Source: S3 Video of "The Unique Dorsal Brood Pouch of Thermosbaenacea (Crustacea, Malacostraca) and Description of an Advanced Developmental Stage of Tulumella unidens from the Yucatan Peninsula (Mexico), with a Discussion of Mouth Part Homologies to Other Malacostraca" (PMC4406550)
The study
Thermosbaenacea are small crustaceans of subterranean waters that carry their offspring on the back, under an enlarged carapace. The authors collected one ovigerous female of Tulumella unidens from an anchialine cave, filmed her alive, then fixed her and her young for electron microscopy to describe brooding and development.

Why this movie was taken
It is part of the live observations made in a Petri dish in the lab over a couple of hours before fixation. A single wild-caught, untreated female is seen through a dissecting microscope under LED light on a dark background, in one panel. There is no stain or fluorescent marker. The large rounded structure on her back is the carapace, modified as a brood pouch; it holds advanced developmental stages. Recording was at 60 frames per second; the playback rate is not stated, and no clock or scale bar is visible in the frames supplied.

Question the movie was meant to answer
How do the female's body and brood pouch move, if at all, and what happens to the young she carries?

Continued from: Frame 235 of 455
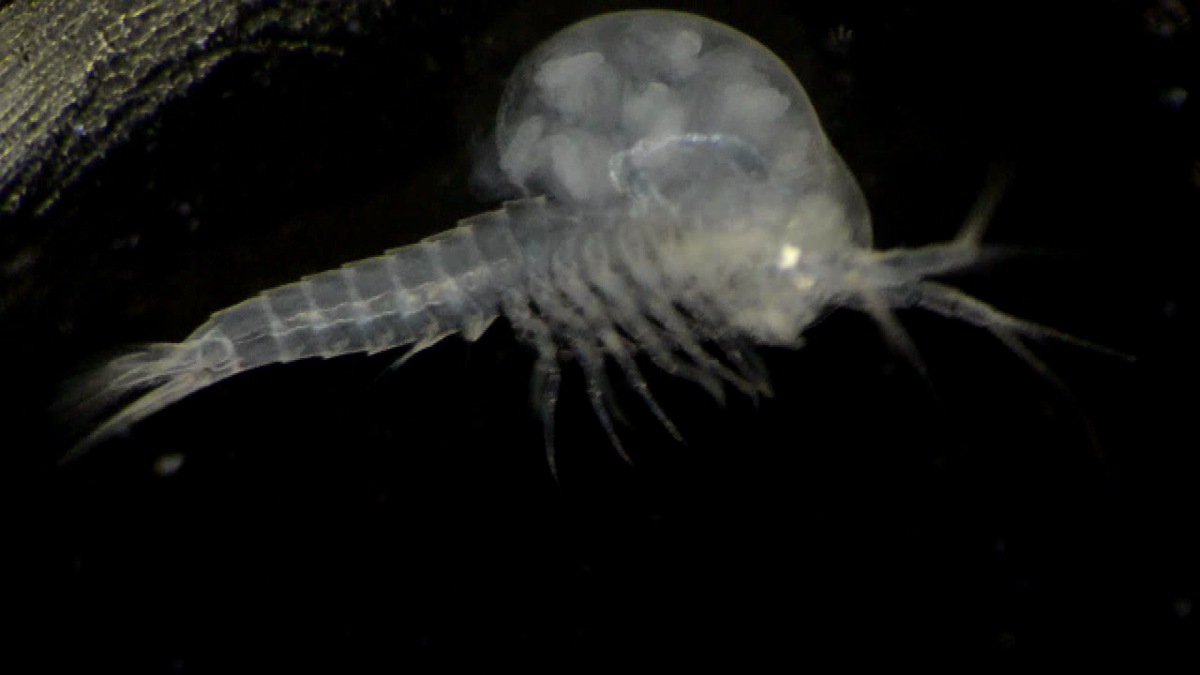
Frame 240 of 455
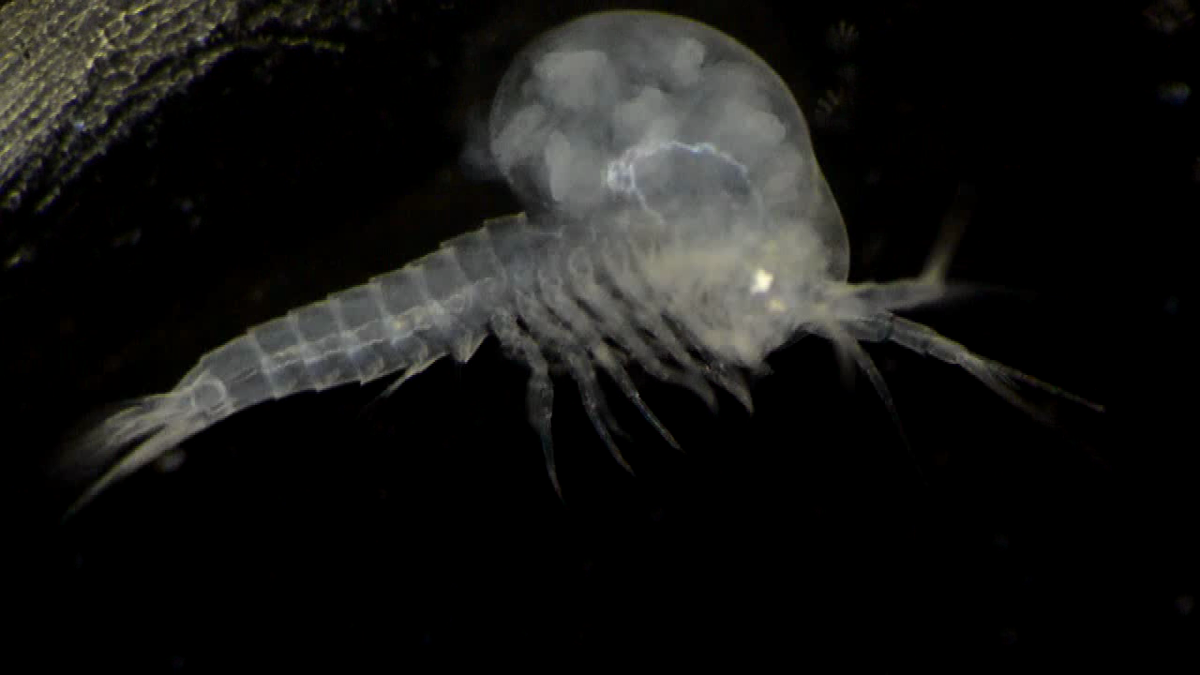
The female slides tailward again, then lowers her tail by bending the pleon, so the earlier jolt was part of a longer adjustment. She moves back by frame 236 and pauses. Her tail drops from about frame 238, its uropods blurring, and her head dips and slips back by frame 240. A nearby particle stays put, and the tail falls farther than the head, so the pleon is flexing toward the belly. The flexion is far gentler than a tail flip.

Her hanging legs swing slightly forward relative to the trunk as she retreats. A push against the water or dish would do this, so the legs now look like a possible driver of the retreat, although passive lag is possible. No antennular sweep follows, which weakens the idea that the jolt was recoil from one.

The pouch's arch opens wider and the dome stands higher above the trunk, suggesting body roll, although slight deformation of the flexible pouch is possible. The young remain inside without clear independent movement.

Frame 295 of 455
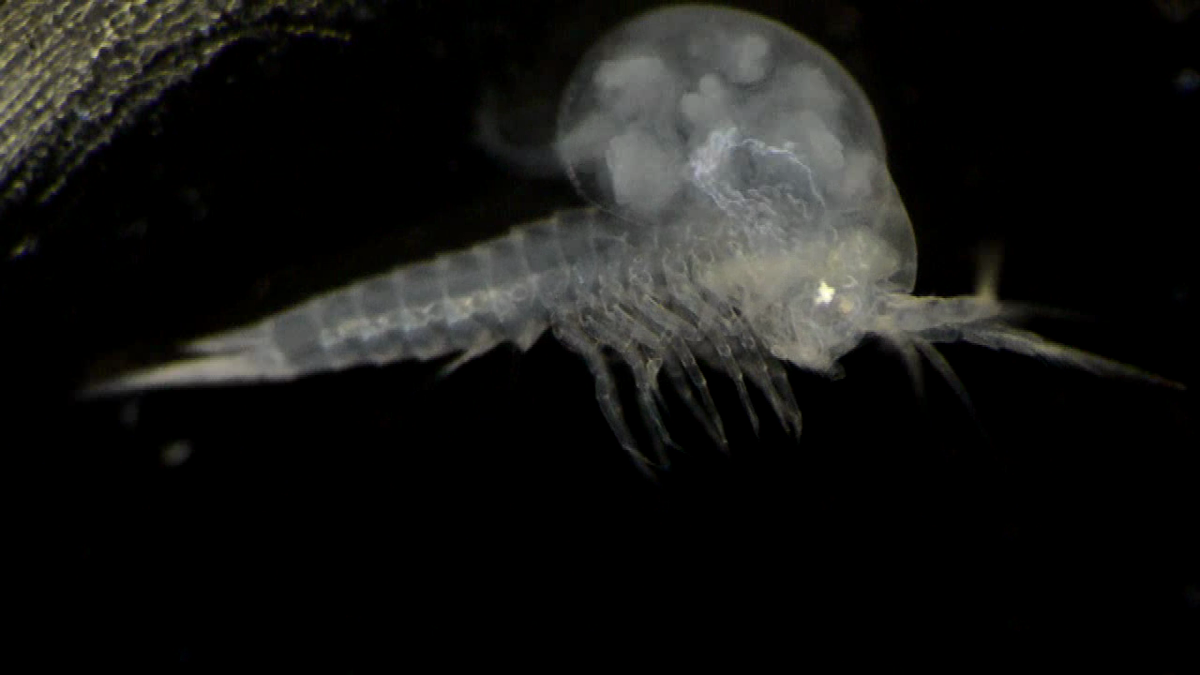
The female reverses her retreat, and one of her young begins to show itself behind the pouch. A small cloudy lump has ridden at the pouch's rear margin so far; between about frames 276 and 295 it opens into a slender hook, its base at the margin and its tip curling upward. It resembles the pleon of a juvenile, which in another film of a newly released young of this species also lies coiled against the body and then straightens. The unrolling starts during her slow creep forward, so drag alone explains it poorly, and active extension is likely. No young leaves.

Relative to a nearby particle, her head dips until frame 258, rises by 267, and has moved forward by 286 and farther by 295. Her tail rises abruptly only between 286 and 295, undoing the earlier flexion, while the uropods become a narrow bundle, so some roll is likely too. A rear thoracic leg swings back under the pleon at 262 to 266 and returns by 268; this single stroke could help push her forward, but no rhythm follows. Both antennules stay forward without another sweep.

The pouch's arch closes into a crinkled ring at 258, reopens by 277, then crumples during the tail lift. The first change comes with little change in body outline, so body roll alone explains it less well; membrane movement or a small tilt remains possible. The other young keep their arrangement.

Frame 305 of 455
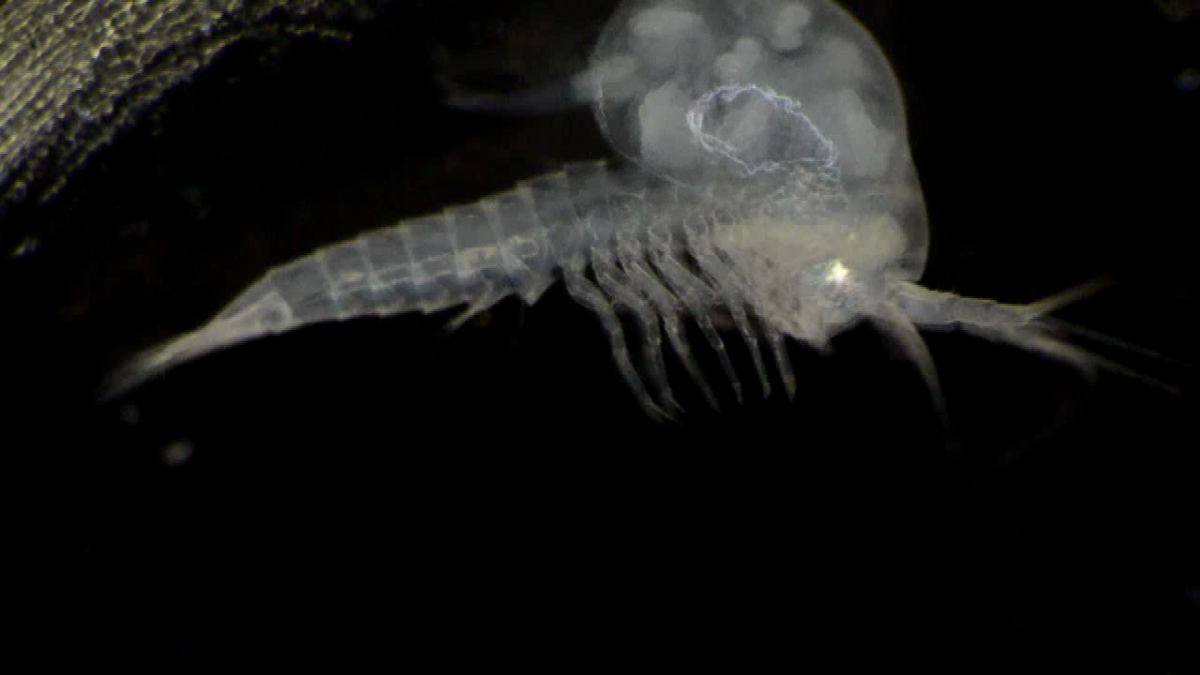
The juvenile at the rear of the pouch straightens its pleon as its mother makes another antennular sweep. The upturned hook opens between frames 299 and 305 into a long, tapering process with a forked end, like a pleon tipped by uropods, and its reach beyond the margin grows to roughly 0.4 of the pouch's length. Its tip moves tailward against the stationary background while the pouch first moves forward and then slips back, so it is neither a background object nor a flap merely trailing. Her lunge may help pull it straight, but active extension by the juvenile is the likelier main cause. The rest of its body seems to stay at or inside the margin, and it does not detach.

The mother's antennules point forward until frame 298. One drops by 300, curls back beneath the mouthparts by 302, and is back beside its partner by 304, with no lowered hold beforehand, so that hold is not a required preparation. This again suits a quick wipe of its sensory setae, although contact is not visible.

Her head rises and moves forward until 302, then dips and slips back as the limb is released. Her pleon keeps rising while the uropods angle down, bending the tail end toward the belly. The legs hang in a more regular row without beating, and the pouch's crumpled loop opens into a ring, which together suggest body roll.

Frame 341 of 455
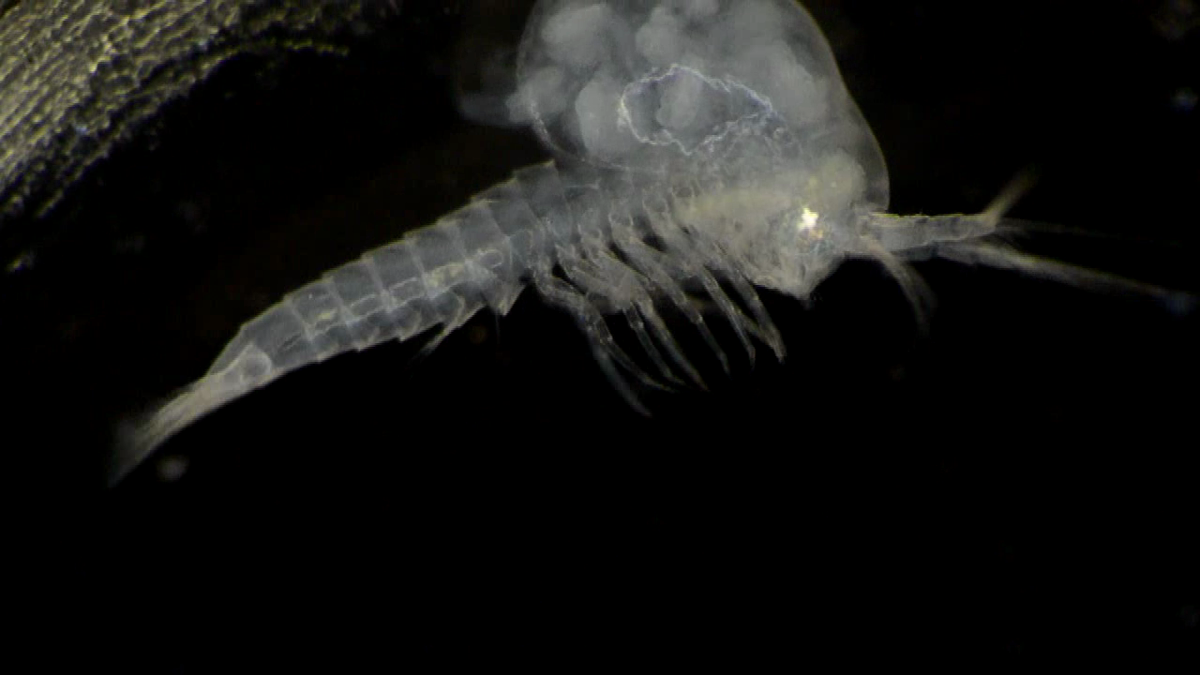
The juvenile withdraws its pleon as its mother sweeps an antennule again, pitches up and retreats. The long process is still at full reach at frame 308, droops and bends toward the mother's pleon by 316, and shortens to a stub at the pouch margin by 341, at a little under half its greatest reach. Much of the late shortening comes as the pouch backs toward the tip, so her movement may help fold it, but the reversal of its curve points to bending by the juvenile too. It stays attached and no young leaves.

The mother's antennules stay forward until one swings down at 330, lies back under the mouthparts at 331, and is out again by 333. Her head, which had risen slowly until 329, jumps upward during this stroke and then sinks partway, so the swing again lifts her front end. She then slips tailward as her tail drops sharply by 341, with the pleon bending gently toward the belly. The uropods fan slightly by 311 and gather by 341. A rear thoracic leg folds back under the pleon at 335 to 338 and hangs forward again by 341, a single stroke that may help drive the retreat.

The pouch's loop folds at its rear by 311, holds that shape, then reopens during the pitch, again favouring body movement over regular ventilation. The other young remain packed.

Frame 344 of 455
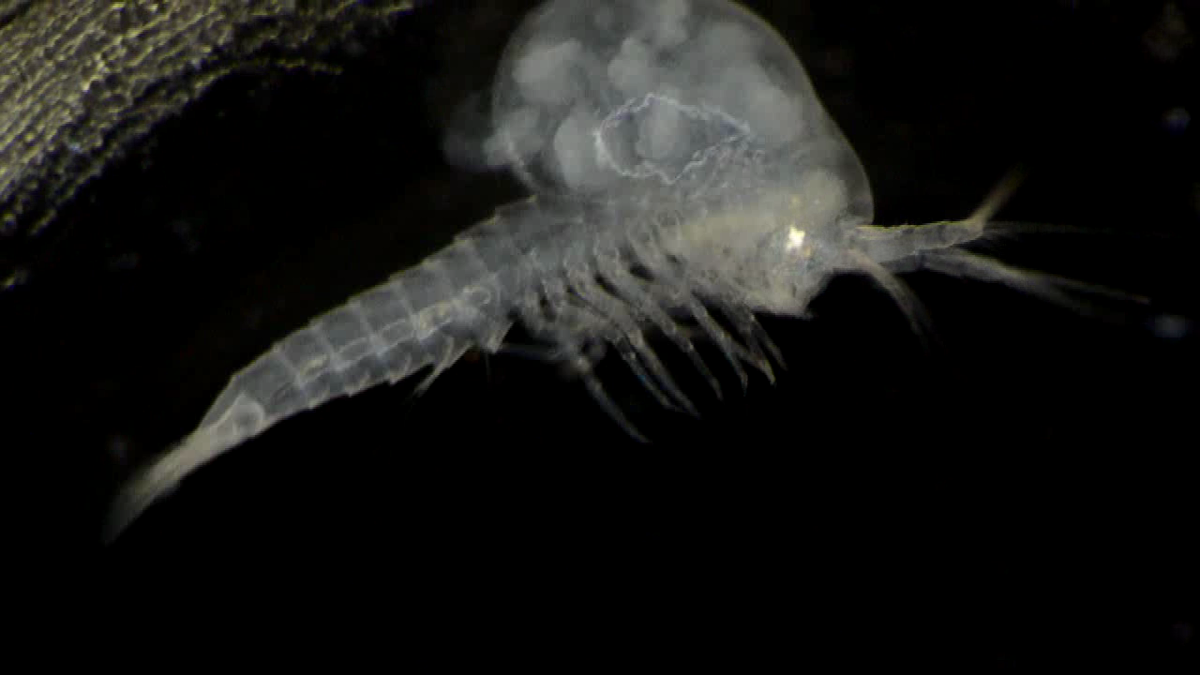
The female pitches further as her tail drops and her head nearly keeps its place relative to background particles. Her pleon hardly changes its angle to the trunk, so this step is mostly whole-body rotation rather than further flexion of the abdomen. Meanwhile a rear thoracic leg again leaves the hanging row: it blurs at frame 342 and by 343 reaches straight back beneath the front of the pleon, while the forward legs keep their places. It follows directly on the previous rear-leg stroke, so the two may be a left and a right leg stepping in turn. Most of the tail's drop comes as this leg swings, so a rear-leg push may help tilt her, although it could simply be repositioning. Two swings are not a swimming rhythm.

Both antennules hold still, and the internal loop stays open as the pouch tilts tailward with the trunk. The juvenile's folded pleon travels down with the pouch as a cloudy lump at its rear margin, shortening slightly more. The other young stay packed inside, and none is seen leaving.

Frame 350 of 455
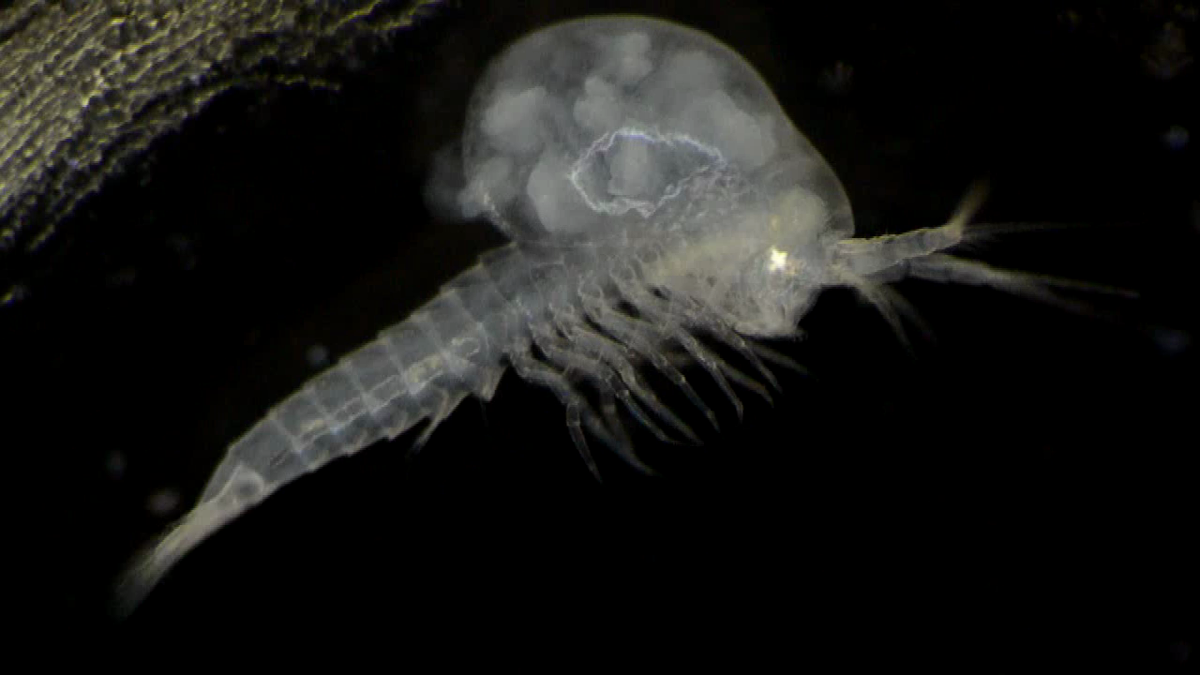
The female brings the rear leg forward again while her tail keeps sinking, which makes a push by that leg less convincing as the sole cause of the tilt. The leg swings down from beneath the pleon at frame 345 and is back among the hanging legs by 347, completing one back-and-forth stroke. The others hold their row without a travelling beat, so this is not swimming. Yet the tail falls steadily through the leg's return and only slightly more slowly to frame 350, uncovering particles behind the pleon. Relative to particles, the head stays nearly level but slips tailward, and the pleon keeps its angle to the trunk, so the whole body pivots near the front. Passive settling or small, unresolved limb movements could sustain this.

The internal loop stays open and the young keep their arrangement. The juvenile at the rear margin keeps its pleon folded into a rounded, cloudy lump that moves with the pouch, and no young leaves.

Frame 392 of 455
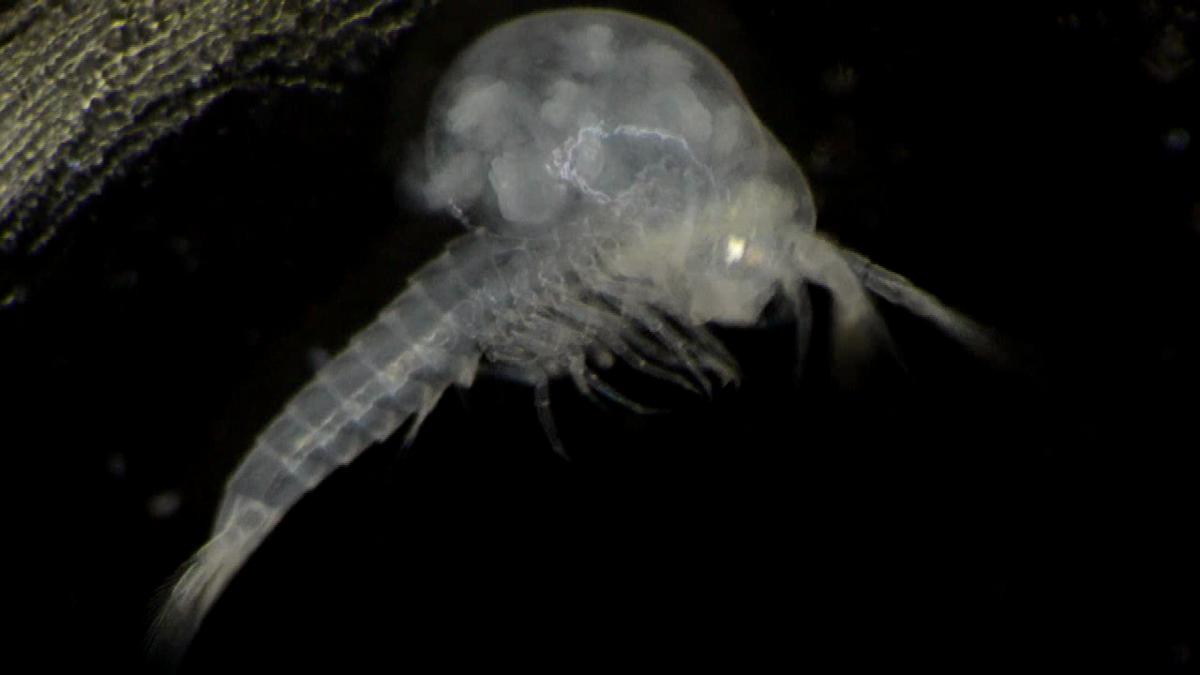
The female sweeps her antennules beneath her head, then curls her pleon further under and partly extends it again. One antennule swings down at frame 364 and back at 365, its partner bends down too at 366, and from 367 to 369 a limb curls under the mouthparts with its flagella lying back among the front legs; both are out and fanned by 370 or 371. Her head lifts between 364 and 366, as in other sweeps. Repeated visits to the same place beneath the mouth fit grooming, while the lift shows that the swing also pushes her. Another blurred downward bend at 392 could begin a further sweep.

Her tail end swings down and toward the belly through frame 371, stays low at 378 and rises by 385, while particles stay put and her head and pouch drift tailward overall. This reversal makes passive settling a poor explanation for the whole movement; alternating flexor and extensor activity in the pleon is more likely. The uropods loosen from a tight bundle as the tail rises. Her thoracic legs draw up against the trunk by 371, then rear legs swing back at 375 to 378 and hang curved by 380, near the tail's recovery, so they may help push, but no swimming rhythm appears.

The pouch's loop crumples at its rear by 364 and stays so, while the young remain packed. The juvenile's pleon stays folded at the rear margin; no young leaves.

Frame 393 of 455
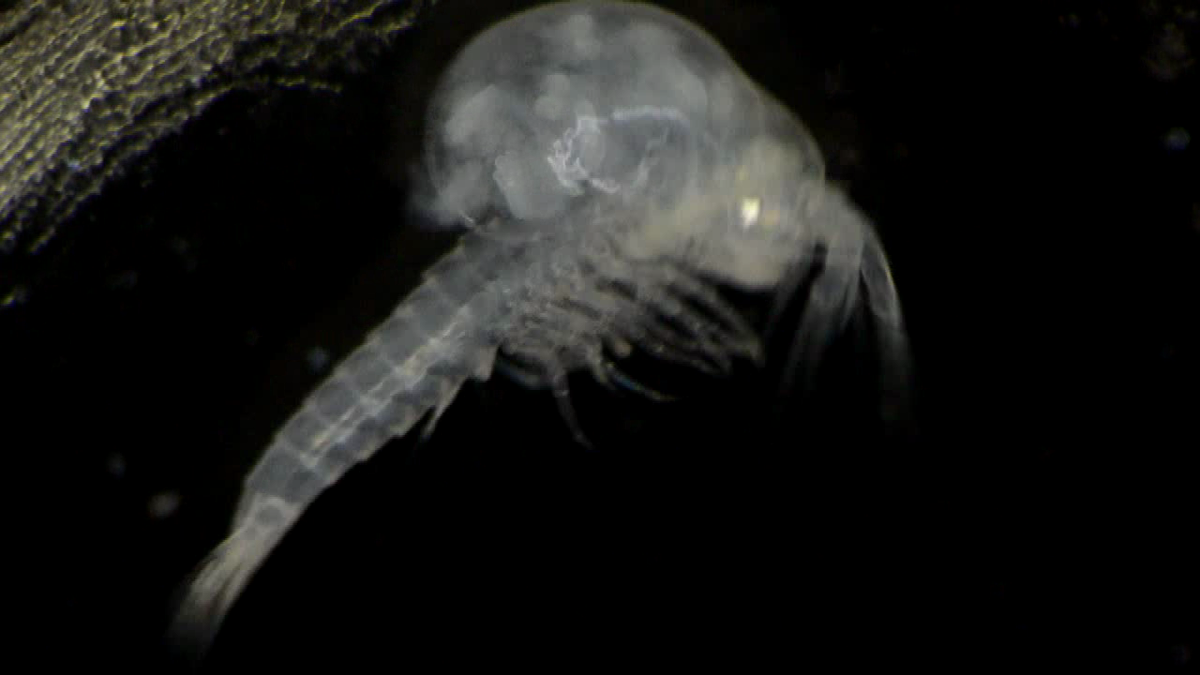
The female brings both antennules down together and lunges forward with her head up, confirming that the downward bend at frame 392 was the start of a stroke. The partner antennule, which stayed extended through most earlier sweeps, now curves steeply below the head beside the blurred first limb. Against stationary particles, her head rises by about a tenth of the pouch's length in this single frame and the whole body moves forward, while the tail advances at nearly the same height. Pushing water downward and backward would produce this lift, so the antennules may act briefly as paddles. The head-up pitching in earlier sweeps may also be reaction to such strokes, although grooming remains possible because one frame cannot show where the limbs go next.

Her legs travel with the trunk, their blur hiding any small push, but no swimming beat is evident. The pouch's internal loop narrows and crumples as the body tilts, again linking its shape to body movement. The other young remain packed, and the juvenile at the rear margin keeps its pleon folded and rides along.

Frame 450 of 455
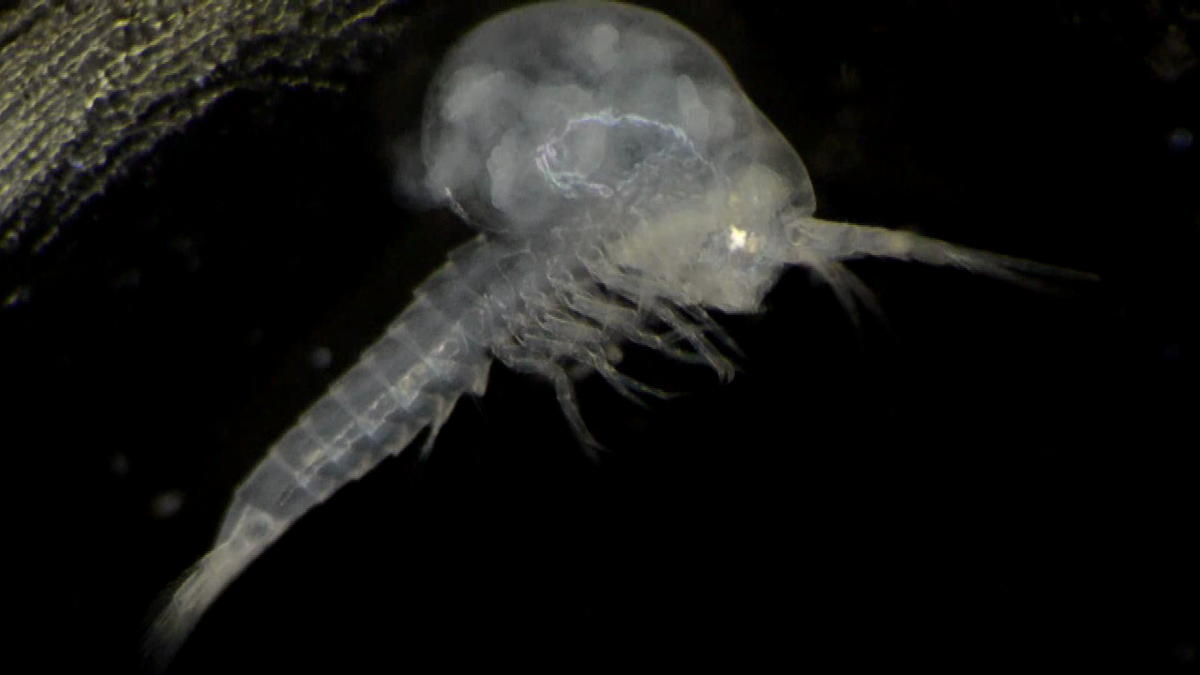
The female carries both antennules on beneath her mouthparts, draws them slowly out, then holds still and sinks. By frame 396 their flagella lie back among the front legs. From 396 to 400 the bases already reach forward while the flagella stay bowed with their ends at the mouth; one slides free by 401, the other by about 403. So slow a withdrawal after so fast a stroke favours grooming, the flagella probably being held and combed there, although contact is not resolved. The lift then looks at least partly like a by-product of the downswing: her head climbs until about 395 to 398 and is already lower by 403.

The antennules are fanned at 403, close together by about 412 and stay extended. Against stationary particles, her head sinks in steps, falling well below its frame 393 level by 450. The tail rises until about 412 before it too sinks, though less than the head. Descent with the limbs at rest suggests that she is slightly denser than the water. Her thoracic legs keep their row and her pleon flexes little, so neither visibly counters the descent.

The internal loop reopens by 403 and stays open, without regular opening and closing that would suggest ventilation. The other young remain packed. The folded pleon of the juvenile at the rear margin becomes more visible by 450, probably through tilt or roll; no young leaves.

